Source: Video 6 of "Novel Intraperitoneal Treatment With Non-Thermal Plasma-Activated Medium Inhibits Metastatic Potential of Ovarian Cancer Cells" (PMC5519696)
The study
The authors expose serum-free RPMI-1640 medium to non-thermal plasma for 10 min, dilute this plasma-activated medium (PAM), and test how it affects the behaviour of the human ovarian cancer line ES2 in culture and in a mouse model of peritoneal metastasis.

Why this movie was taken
It belongs to a set of six IncuCyte real-time imaging videos of cell migration and invasion, comparing culture conditions. Videos 4, 5 and 6 are grouped together, probably as the invasion set; this and the exact treatment here (control or a PAM dilution) are not certain from the available text. One panel: unlabelled cells in greyscale, transmitted-light imaging, on both sides of a cell-free gap. The blue is apparently a software overlay marking the starting gap, not a fluorescent marker. The printed clock runs from day 0, 0:00 to day 1, 12:00 (36 h, 38 frames, about 1 h apart). Field 1.18 x 1.18 mm; scale bar 200 µm.

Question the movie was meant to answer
Do the cells enter the gap under this condition, and if so how far and how fast?

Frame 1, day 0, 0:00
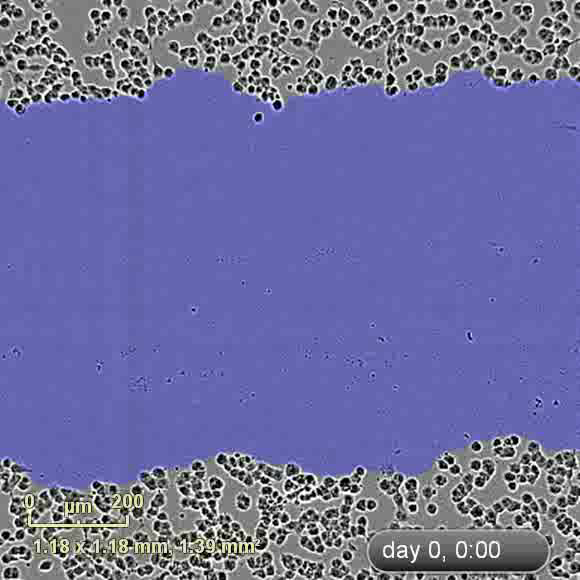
These are ES2 human ovarian cancer cells, a line whose motility matters because ovarian cancer spreads by attaching to and invading the peritoneal lining. Migrating cells normally push out actin-rich protrusions, grip the substrate through integrins and pull their bodies forward by actomyosin contraction. If this is the invasion assay, a matrix probably fills the gap, and cells would also have to squeeze through it or digest it with proteases such as MMPs. The cell-free gap, about 0.75 mm wide, tests whether cells at its edges can do this. Plasma-activated media in other studies carry long-lived oxidants such as hydrogen peroxide and nitrite, which can impair adhesion, motility or survival, but whether these cells received PAM is uncertain.

At the start, the cells have not invaded: both fronts are intact, with one rounded cell just ahead of the upper front and only small debris or residue deeper in. Most cells are round, phase-bright at their rims and gathered in clumps or chains with bare substrate between them, so they are weakly spread; only a few, mainly in the upper population, are elongated. No front shows clear leading protrusions. The rounding could reflect recent handling, matrix overlay or oxidative stress, and one frame cannot separate these; respreading would argue for a recoverable state.

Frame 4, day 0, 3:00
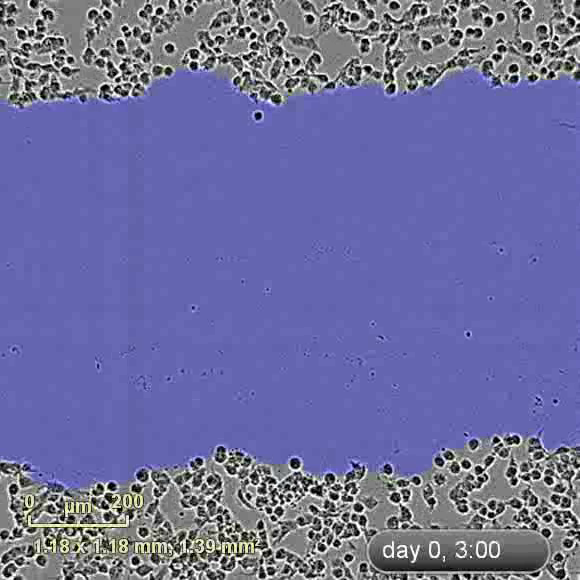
The ES2 cells are regaining grip and shape before they travel. Over these 3 h many cells behind the upper front change from round to flattened, angular or elongated, some linking into strands along the front, and patches of the lower population flatten too. This builds up gradually from hour to hour. It probably reflects integrin adhesions re-forming and actin pushing the membrane outward, so at least part of the initial rounding was recoverable. That fits recovery from handling or matrix overlay, but does not rule out a mild oxidant effect.

Invasion itself has barely begun. Along the lower front a few cells push short, pointed protrusions into the gap, and their bodies move forward by about a cell diameter at most, while the upper front holds its line. The lone cell ahead of that front stays round and in place, so it has neither spread nor migrated. Many other cells also remain round, so recovery is uneven, and a lag this short cannot yet distinguish slow starting from inhibition.

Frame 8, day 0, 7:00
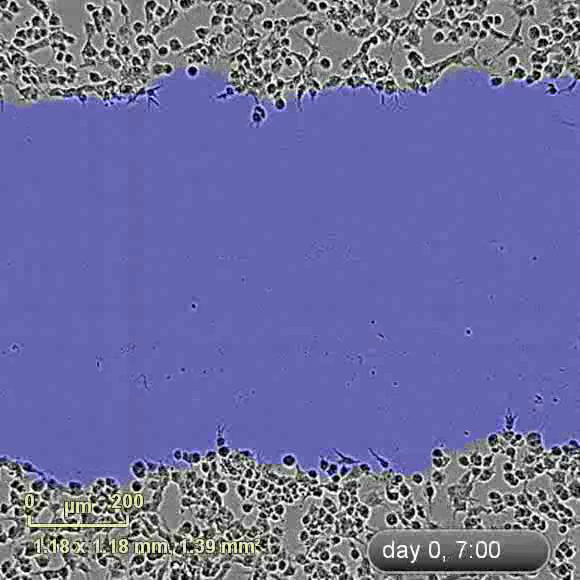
The ES2 cells are switching from respreading to probing the gap, one cell at a time rather than as a sheet. Scattered edge cells on both fronts grow thin, often branched protrusions into it, a few at the lower front by 5:00 and clearly along the upper front by 6:00. At one lower-front site a spike appears first, lengthens, and a small dark cell body follows by 7:00, about 40-50 µm ahead of its neighbours. Nearby, two cells become spindle-shaped and point into the gap. This order fits actin-driven protrusion, new adhesion, then contraction of the body.

The narrow, forked shapes, rather than broad lamellipodia, resemble mesenchymal invasion in 3D matrix, which mildly supports the invasion-assay reading; protease use cannot be seen. The lone cell ahead of the upper front does not set out by itself: a front cell's process reaches it by 5:00, and by 7:00 an enlarged, two-part mass with short gap-facing processes sits there, about three times its original area. A front cell has probably joined it, so these processes do not show whether the lone cell itself is viable; its own division or spreading is a weaker alternative. Most edge cells stay round and the gap remains almost fully open: motility is starting, but slowly and unevenly.

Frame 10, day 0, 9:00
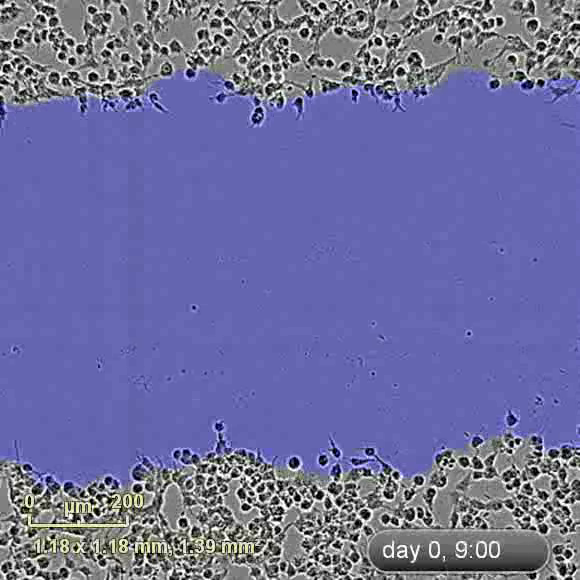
The ES2 cells are now turning probing into body movement, still one cell at a time. At one lower-front site, the spike lengthens by 8:00. By 9:00 a compact cell body sits near where its tip had been, about 30 µm farther in, with a thin process trailing toward the front. A nearby spindle cell shifts its body to its gap-facing end and keeps a long tail attached behind. Front adhesions probably hold while actomyosin contraction moves the body, and rear adhesions release late.

Protrusion does not guarantee progress: the earlier leader near the right of the lower front swells from a forked sliver into a fuller body without gaining ground, and the enlarged mass at the lone cell's site barely moves, still linked to the upper front. Along that front, a few bodies follow their processes just past the edge.

The furthest cells lead by only tens of micrometres in a gap about 750 µm wide. In the fastest companion movie of the same three-movie set, cells are already about 120-140 µm in by 9:00, so entry here is slow. Motility is working in these cells, but its efficiency is low; whether PAM causes this cannot be said while the conditions are unidentified.

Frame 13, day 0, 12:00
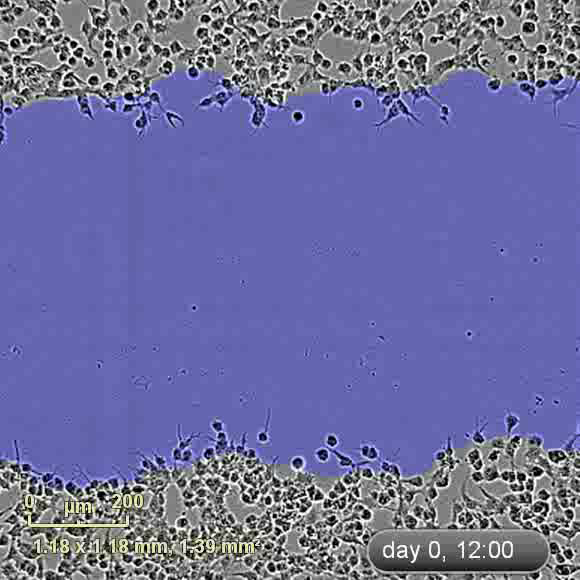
The ES2 cells are recruiting more invaders, but they advance in bursts and often stall. On the right shoulder of the lower front's central bulge, a spike appears at 10:00, a small branched body follows at 11:00, and by 12:00 a compact cell sits clear of its neighbours with a thin process about 55 µm long reaching into the gap. That repeats the protrude-then-pull cycle. The upper front now joins in more strongly, with several branched or forked cells emerging right of centre and on the left.

Other cells lose shape. The lower spindle cell rounds by 10:00 and stays round, and an elongated upper-front cell also rounds, slightly farther in. They have probably lost adhesion or retracted their processes; mitotic rounding is possible, but neither visibly divides. The earlier lower leader gains no ground while a second body lines up behind it, perhaps using the same path.

Lead bodies remain only roughly 50-60 µm in, so recruitment is outpacing penetration.

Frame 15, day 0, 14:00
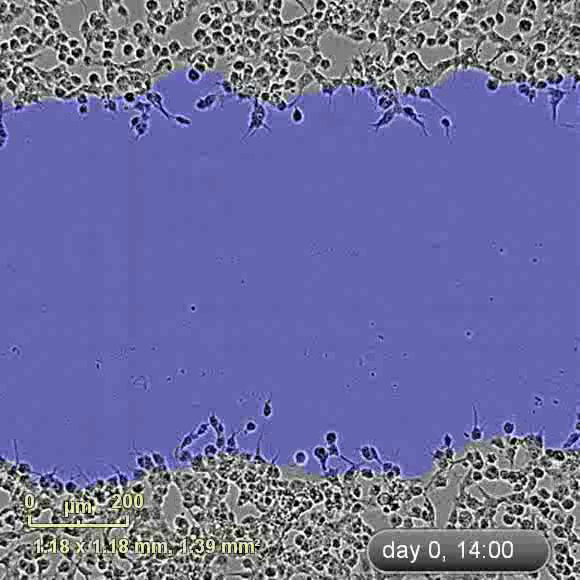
The ES2 cells are producing their first clear breakaway invader. On the right shoulder of the lower front's central bulge, the cell with the long leading process draws its body along that path, elongating by 13:00 and reaching roughly the former tip position by 14:00. That is about 60 µm in 2 h, leaving it nearly 100 µm ahead of the local front. A second cell appears alongside, elongated at 13:00 and round at 14:00; it could be a follower or a daughter, but no division is resolved.

Rounding looks reversible in some invaders. The round cell at the bulge's tip elongates, with spindle neighbours forming short strands behind and beside it, while an upper-front cell rounds and then sends a fresh process inward by 14:00. Cells probably cycle between adhesion, contraction and re-polarization.

Direction is not guaranteed: the round cell near the middle of the upper front becomes teardrop-shaped, then is no longer distinct in the gap, probably having rejoined the front. The right-hand lower leader loses its tail and stalls. Fast bursts therefore still yield little overall closure.

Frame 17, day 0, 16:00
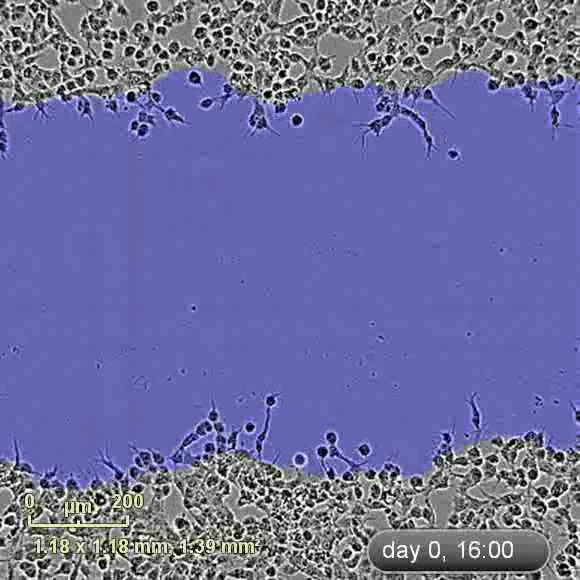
The ES2 cells now invade more deeply in a few places, with individual invaders at different stages of the protrude-then-pull cycle. On the right of the lower front, one cell keeps its long spike until 15:00 while its body stays at the front; by 16:00 the body is spindle-shaped, forked at the tip and drawn roughly 35 µm in. Contraction probably waits until the leading adhesions can bear load.

Right of centre on the upper front, a small cell travels about 60 µm in 2 h, led by a process at 15:00 and rounded at 16:00, well over 100 µm ahead. Its neighbours stretch into a curved file.

The lower breakaway cell slows, gaining only about 15 µm. A spindle cell behind it extends a long strand to its rear, perhaps following its track; contact guidance or cell-cell adhesion could explain this.

Near the middle of the upper front, a cell about 50 µm into the gap tapers toward the front at 15:00, with a thin process behind it, then is round again at 16:00 without gaining ground, so changing shape alone does not produce invasion. Most of the gap remains empty.

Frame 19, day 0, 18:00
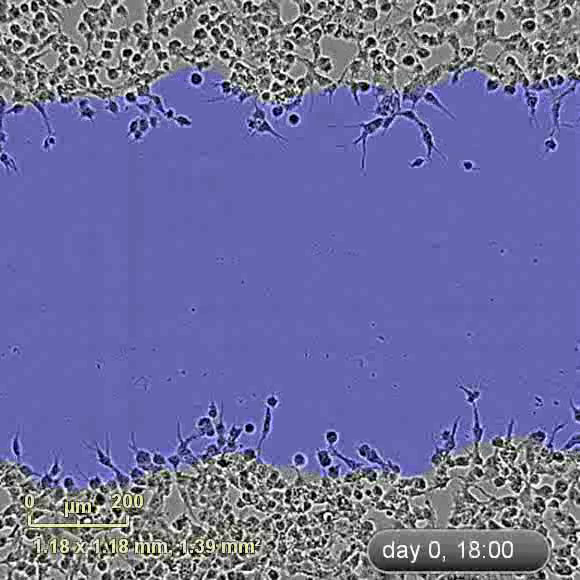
The ES2 cells are now invading in leader-follower pairs: where one cell has opened a route, a second often comes in behind it. On the right of the lower front, the spindle cell stretches by 17:00 and contracts into a compact, branched body by 18:00, about 40 µm farther in, as a new spindle cell enters directly behind. Behind the breakaway cell, the follower moves its body about 45 µm along its strand, although the leader barely advances. This strengthens the shared-track idea; if matrix is present, leaders may have loosened or aligned it, but cell-cell adhesion could also guide followers.

At both ends of the upper front, cells extend a process and draw their bodies roughly 60-80 µm inward in 2 h, with strands behind them reaching back to the front. The deepest small cell gains about 40 µm, partly sideways, so its steering is loose. A spindle cell appears beside the file's tip at 17:00, by detachment or division; neither is resolved.

Many edge cells still hold position, and the central gap stays empty.

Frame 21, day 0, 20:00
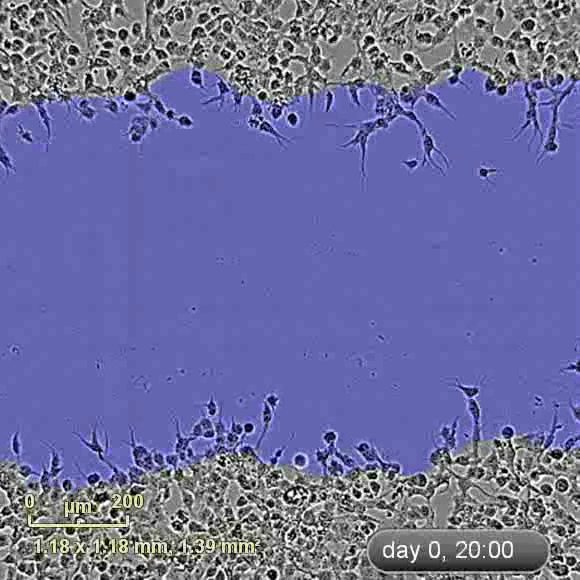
The ES2 cells behind the leaders are now closing up on them faster than the leaders advance. On the right of the lower front, the follower moves its body about 45 µm along its strand and arrives just behind the leader, which gains no ground and instead spreads sideways, sending processes across its path. Behind the breakaway cell, the follower also draws up close while that leader stays put. A lead cell probably has to build new adhesions, and perhaps loosen matrix, whereas followers may use a prepared track.

Protrusion still does not fix direction. The deepest upper cell regrows processes and travels about 30 µm, mostly sideways, while a small cell at the left drifts sideways and slightly back. A round cell in the upper front's pocket becomes angular again, but one lower spike cell fills out by 19:00 and rounds by 20:00, through retraction or mitotic entry.

A branched cell also enters from beyond the right side of the field, so its starting point is unknown. The central gap stays empty.

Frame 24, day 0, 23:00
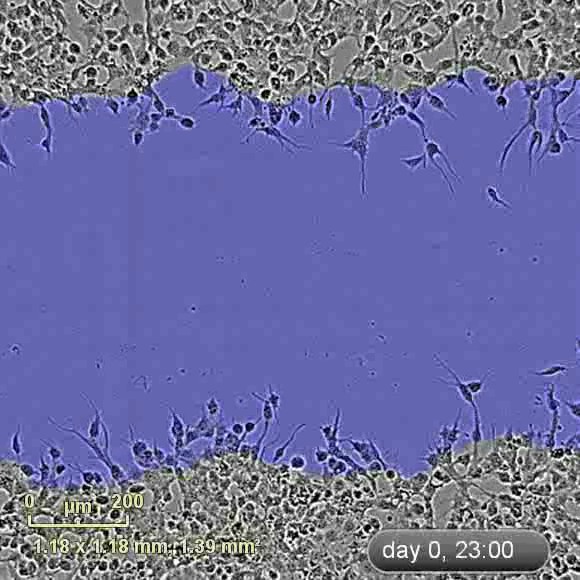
The ES2 cells are sending longer processes into the gap, and some are now cashing them in for body movement. The deepest upper cell barely moves while it extends a process inward from 21:00 to 22:00; by 23:00 it is spindle-shaped and about 45 µm farther in, over 200 µm ahead of its front. At the right of the lower front, a spike cell draws its body roughly 60-80 µm along its path, leaving a rear strand. A large upper cell does most of its reaching first: its process lengthens mainly by 21:00, ending about 35 µm deeper, and its body follows by only about 15-25 µm. That fits contraction lagging behind a newly held front adhesion.

The lower-right follower now pulls up beside its stalled leader, and a process about 70 µm long reaches past both. If it belongs to the follower, lead position is exchangeable; overlap hides its origin. The strand's base also thickens, perhaps as a third cell enters.

The cell from beyond the field moves parallel to the front, so polarity alone does not ensure closure. The central gap remains empty.

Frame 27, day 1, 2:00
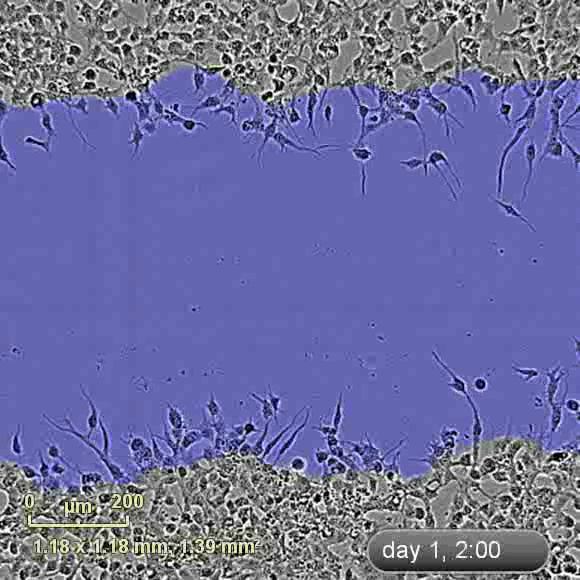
The ES2 cells are now changing who leads. At the right of the lower front, the touching pair separates by 0:00, showing that the roughly 70 µm leading process belongs to the former follower. The old leader keeps only a short process and by 2:00 is round, from lost adhesion or mitotic entry; division is not seen. The new leader barely moves, while a third cell body becomes distinct low on the strand behind it, supporting a shared path.

The deepest upper cell keeps its spindle shape and travels about 45-50 µm in 3 h, partly sideways, probably through continuous adhesion turnover. Behind it, another cell lengthens its process by roughly 50-60 µm, almost to its tail, perhaps along its track. The large upper cell loses most of its side branches and compacts: its rear draws in toward a nearly fixed tip, but its centre moves only about 10-15 µm, so contraction is shortening the cell more than carrying it forward.

Elsewhere, the cell from beyond the field still moves along the front. Invasion persists through individuals and files, and the central gap stays empty.

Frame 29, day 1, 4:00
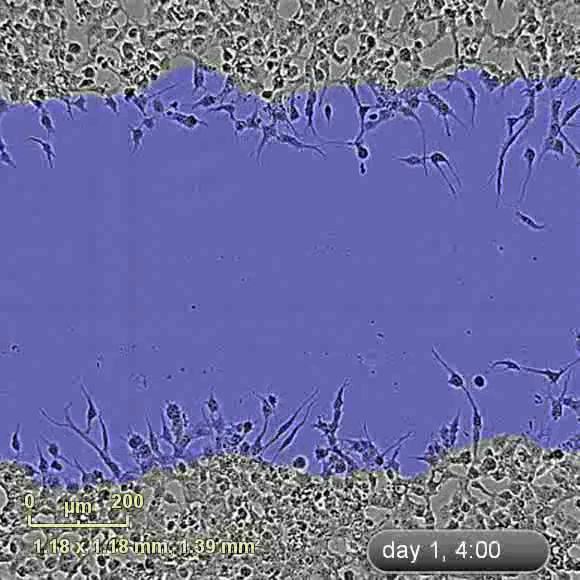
The ES2 cells still gain ground only locally, because retraction and stalling offset extension: the typical depth reached from either front hardly changes, staying near 140 µm. The deepest upper cell shortens its tail and moves its body about 40 µm, again largely sideways, while its tip advances less; this fits front adhesions holding as rear ones release. Right of the lower front's central bulge, two parallel spindle cells reach inward side by side. One extends its tip and body by about 40 µm; its partner's body moves only about 10 µm as its thin process reaches alongside, perhaps following the same cue. To the left of the right-hand file, a clumped edge cell becomes a spindle.

By contrast, the large upper cell loses most of its roughly 70 µm process by 3:00, leaving a beaded stub, and its body does not advance: its front adhesions probably failed.

The old lower-right leader stays round for at least 2 h undivided, making ordinary mitosis less likely, whereas a round neighbour near the field's edge re-elongates by 3:00. The new leader barely moves. Beyond them, a cell travels about 40 µm along the front, joined to a second by a strand. Most of the gap remains open.

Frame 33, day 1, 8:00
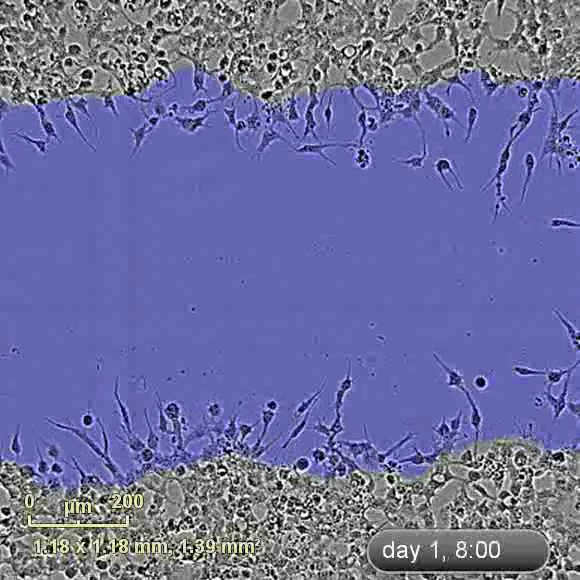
Some ES2 invaders are now losing their shape while others still advance, so the two margins deepen little. The large upper cell with the beaded stub becomes a cluster of small rounded blebs from 6:00 to 8:00, and a similar cluster appears at the right end of the upper front. This could be early apoptosis, but strong reversible blebbing or vesicle formation looks similar. Stress from serum-free medium, oxidants or loss of anchorage could each cause it. In the upper right file, the long leading process turns beaded at 7:00-8:00, while bodies thicken one behind another along its base. The left lower leader rounds by 7:00, and the old lower-right leader, now round for at least 6 h, still has not divided.

Other cells still invade. Left of the lower bulge, a spike lengthens by about 45 µm from 6:00 to 7:00, and a spindle body follows. One parallel spindle cell moves its body about 60 µm, more than twice as far as its tip, as its tail shortens; its partner trails it.

The cell travelling along the lower front touches the round cell at 5:00-6:00, then withdraws by 7:00, possibly by contact inhibition. The deepest upper cell travels sideways to the edge of the field.

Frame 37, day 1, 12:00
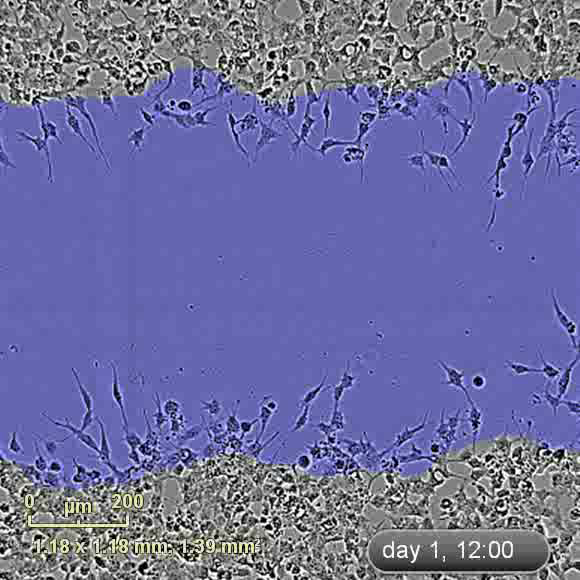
After 36 h, the ES2 cells do enter the gap, as individuals and loose files, but they do not close it. Leading tips typically lie about 120-220 µm from their fronts, or roughly 4-6 µm/h averaged from the start, and a little over half the width stays open. Typical depth has grown only slightly since day 1, 0:00, because stalls and retractions cancel faster bursts.

Rounding again proves reversible: the left lower leader re-elongates by 9:00, and its tip ends about 220 µm from the original front with two bodies in line. A horseshoe-shaped upper cell rounds at 9:00 and respreads by 10:00, apparently as two bodies by 12:00. These brief roundings could be mitotic, but no division is resolved. The old lower-right leader, round for 10 h, is more probably arrested or dying.

The upper blebbed cell does not disperse but becomes a vesicle-filled body touching neighbours, with a process beyond it, so reversible blebbing or engulfment rivals apoptosis.

In both companion movies of this set the cells fill more of the gap, and in the fastest the two sides meet. Invasion is therefore slow here, but the treatments are not identified, so PAM cannot be named as the cause.

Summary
ES2 cells invade by repeated protrusion, adhesion and contraction: a process extends, its tip holds, and the body is drawn along it. They start mostly round and respread over the first 3 h, so part of the rounding is recoverable; cells in both companion movies of the set also start round, which points to shared handling or matrix overlay rather than to one treatment. By 5:00-7:00, edge cells probe the gap with thin, branched processes, and by 9:00 some bodies follow. A breakaway invader is clear by 14:00, and leader-follower pairs by 18:00. From day 1, 0:00, leaders stall, round up or are replaced, some cells bleb by day 1, 8:00, and net advance slows sharply. Individuals and loose files occupy both margins at 36 h. The deepest upper cell leaves sideways, but a file of several bodies fills the path behind it. Integrin adhesion and actomyosin contraction are inferred from shape and known from other cells. The narrow, forked shapes, unlike the broad, flat cells in the companion migration movies, suggest invasion through matrix, but neither matrix nor protease activity is visible.

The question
The cells do enter the gap but do not close it. Entry is minimal at 9:00, scattered at 18:00, and established on both sides by day 1, 2:00. Typical depth on each side is about 100 µm at 18:00, 130 µm at day 1, 0:00 and only 150 µm at 36 h, so most progress comes in the first 24 h. At the end, leading tips lie about 120-220 µm in, roughly 4-6 µm/h averaged from the start; the upper right file reaches about 300 µm, near 8 µm/h. A little over half the gap's width stays open, less on the right, where some cells came from outside the field. This is the slowest of the three companion movies: invaded cells cover about 28% of the gap at 36 h, against about 44% in Video 5 and over 80% in Video 4, where the two sides meet around day 1, 0:00. That order would fit a graded inhibition, and the same group reports that PAM suppresses ovarian cancer cell migration and invasion (PMC7962102), but the treatments are not labelled, each is a single field, and Video 4 starts with denser cells and a slightly narrower gap. A PAM effect is plausible, not shown.

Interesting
Cells reuse routes and exchange leadership. At the lower right, a follower passes its leader around day 1, 0:00, and at the upper right several bodies line one path by 36 h. Leaders may open or align matrix. Other work finds that ES-2 cells migrate singly in scratch wounds, and that blocking MMPs stops their passage through collagen I but cuts passage through Matrigel by only about 30% (PMC2519089), so tracks need not be proteolytic. I am fairly sure of the files, but not of the cause; labelled matrix, MMP inhibition and cadherin blocking could separate matrix tracks from cell-cell adhesion.

Rounding has several fates. Some cells respread within hours, while one lower-right cell stays round, almost motionless, for at least 10 h; a blebbed upper cell remains ambiguous. Adhesion loss, arrest and death may coexist. The shapes are clear, the fates uncertain; caspase, cell-cycle and redox reporters with faster imaging would help.

The populations behind the fronts fill most of their bare spaces by about 20:00 on day 0, while much of the gap stays empty. Spreading or proliferation may therefore outpace invasion. I am confident of the filling, not its cause; nuclear tracking with proliferation blocked would separate them.

